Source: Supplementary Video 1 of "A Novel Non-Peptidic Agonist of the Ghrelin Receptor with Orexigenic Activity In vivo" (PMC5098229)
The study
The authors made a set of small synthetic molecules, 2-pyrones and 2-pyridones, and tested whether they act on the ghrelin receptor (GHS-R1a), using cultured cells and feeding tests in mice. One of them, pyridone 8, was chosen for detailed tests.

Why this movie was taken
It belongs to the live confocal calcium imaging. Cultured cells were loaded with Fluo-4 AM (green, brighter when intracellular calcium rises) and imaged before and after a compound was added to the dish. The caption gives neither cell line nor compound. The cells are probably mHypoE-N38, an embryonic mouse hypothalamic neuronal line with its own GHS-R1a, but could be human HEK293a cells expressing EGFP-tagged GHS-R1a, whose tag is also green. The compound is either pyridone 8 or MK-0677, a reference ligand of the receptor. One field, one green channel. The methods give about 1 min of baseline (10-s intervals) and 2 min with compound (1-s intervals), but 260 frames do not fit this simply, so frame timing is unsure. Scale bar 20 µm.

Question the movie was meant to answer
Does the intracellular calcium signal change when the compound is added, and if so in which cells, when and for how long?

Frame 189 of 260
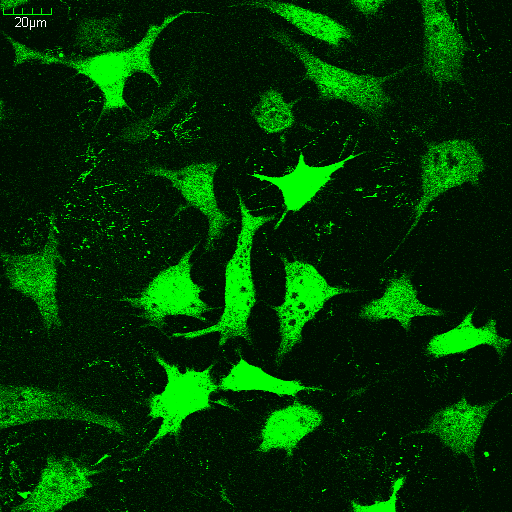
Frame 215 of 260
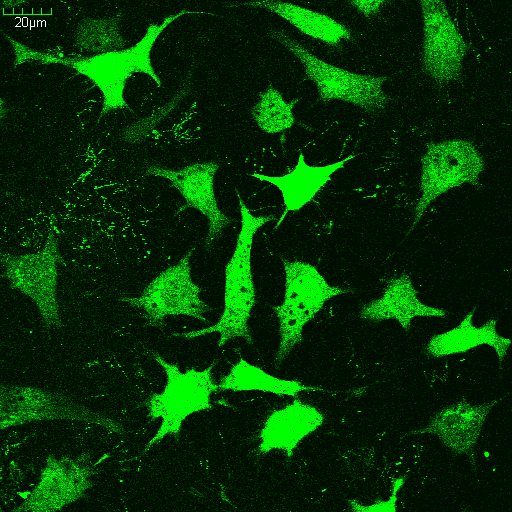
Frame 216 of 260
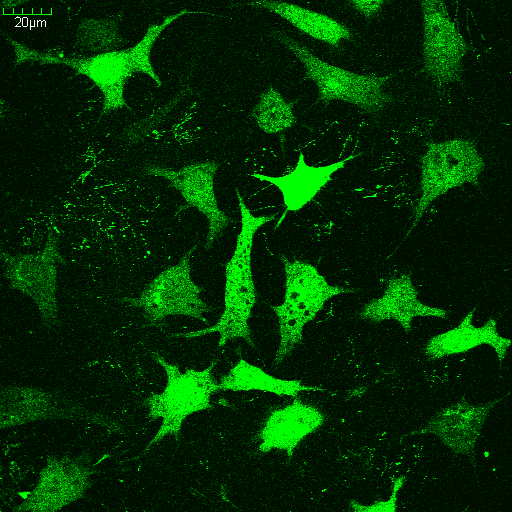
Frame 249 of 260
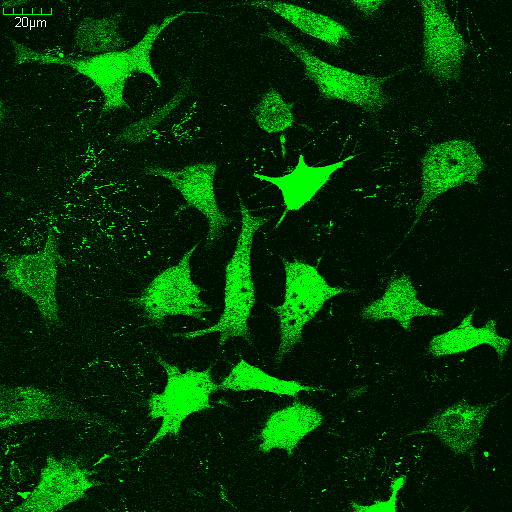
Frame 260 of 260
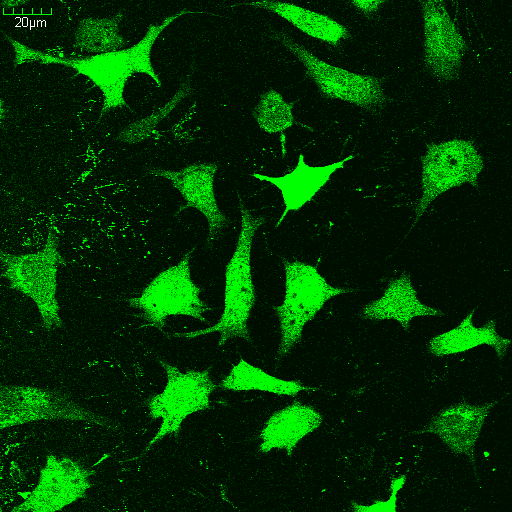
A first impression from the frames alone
A single cell fires a late, isolated flare after a smaller earlier rise. Frames: this cell rises near 212-215, then flares nearly to saturation near 223-226 and fades over some fifteen frames, while nearby threads and somata barely change. This is the cleanest single-cell calcium event in the movie because focus cannot affect one cell alone. Knowledge: ER release followed by pump clearance has this shape, as would brief voltage-gated entry in a neuronal cell.

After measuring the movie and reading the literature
One cell's two calcium flares from opposite ends
After nearly all cells in the dish had lit up together, one small cell out of 18 measured flared twice more, the first flare sweeping down from its top and the second sweeping up from its bottom; what caused this could not be tested.

No vehicle movie or drug test exists in these files, so cause and mechanism are untested. What follows rests on one cell and two events.

After the rise that lights almost every cell at frames 186-190, one of 18 measured regions brightens again at frames 212-215 and more strongly at 223-240. Relative to other cells the peaks are 1.6 and 2.1 times the level before, against noise near 3%. The first reader is right in place, order and shape. Two qualifications apply. A focus or tilt shift affects the field at frames 216-221, so the end of the first flare and the onset of the second lie at its edges. And the cell is not wholly alone: one at the top right has a late rise at 239-246 while threads around it stay flat.

The more informative feature was not in the first reading: each flare fills the cell from one end. In the first, the top doubles in one frame while the bottom is unchanged; in the second, the bottom goes from 94 to 161 while the top is unchanged (visible). Half-rise times give opposite gradients, R2 0.54 and 0.91, and none for the same cell's first response. Opposite directions exclude scanning order. Against this, the first fit is modest, the p values are optimistic because tiles are correlated, and four of seven other cells show weak gradients in the first response, though at least 3.5 times shallower. A strand beneath the cell brightens one frame before the second flare and remains 2.6 times its earlier level after the soma recovers. It may be raised calcium, more dye, or a change of position as focus returned.

The best reading is regenerative release sweeping through one cell from two different starts, then cleared. That favours the first reader's store release and makes a simple whole-cell voltage-gated entry less likely, but does not identify the source. Whether the compound provoked it is open: no flare in frames 1-120, but fluo-4 itself can induce slow spikes in hypothalamic neurons (PMC2835761).

The switched-end sweep repeats in none of three other movies; a late single-cell transient repeats in one, Video 4, without a measurable direction.

Fig. 5 gives only averaged bars. The principle, many release sites feeding whole-cell waves, is known (PMC5702060; PMC8302619). This is a new case of a known kind. Faster, unsaturated imaging with a membrane label, vehicle dishes and store depletion would decide it.

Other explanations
1. Focus, tilt or drift: the shift at 216-221 is real, but far threads change about 12% and near threads the opposite way while the soma doubles and stays raised long after the shift ends. For the soma flares: 0.03. For the strand's brightening alone, which coincides with the return of focus at 222-223: 0.3; its x position and width do not change and its level before 216 was only about 28.
2. Voltage-gated entry or bursts: usually fills a small soma without a 2-3 frame sweep, but local entry in a process followed by release stays open. 0.2.
3. Spontaneous or dye-induced spikes: PMC2835761 reports slow spikes in SCN neurons attributed to fluo-4. This cell shows none in frames 1-120 (largest 3-frame ratio 1.08), but brightness falls to about 6 by frame 180, so frames 120-186 could hide one. 0.35 as trigger; overlaps with store release.
4. A message or pull from the bright branched cell through the strand: the strand rises first and points that way, but that cell is saturated, so no trigger can be read. 0.08.
5. Membrane damage or dying cell: soma returns to baseline and keeps its shape. 0.03.

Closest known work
Nearest, opened: PMC5702060, HEK293/HeLa cells, about 65 carbachol-sensitive release sites per HEK cell, puffs usually growing into waves that invade the cell. Same: many possible starting sites, whole-cell waves. Left as new: two successive waves from opposite ends, seen in one probable N38 cell; passages read do not describe this. PMC8302619 (opened): HeLa, waves at stronger stimulation from tethered IP3 receptors; no hypothalamic cells. PMC2835761 (opened): slow fluo-4 spikes in rat SCN neurons, judged dye-induced; no spatial origin or agonist in passages read. PMC3249454 (opened): ghrelin raises calcium in single arcuate neurons; no spatial spread in passages read. PMC9328419 (opened): endothelial IP3 waves begin locally. PMC6032407 and PMC2820089: title and opening only.

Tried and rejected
Repeated or spliced frames (no identical neighbours); global intensity change (field-normalised trace keeps both peaks); focus (near and far threads); raster-scan delay (opposite directions); cell movement (thresholded centroid moves 1-3 px towards the brighter end). A sham window, frames 200-206, gave no rising tiles, so it shows no false rise but does not calibrate direction. Rises near frame 225 in left-edge cells 34, 56, 65 rejected as independent flares because threads recover with them (34->46 for 56 and 65). Direction in Video 4: nothing found. Searches (titles and abstracts only) found no pole-switching wave in N38 or another hypothalamic line.

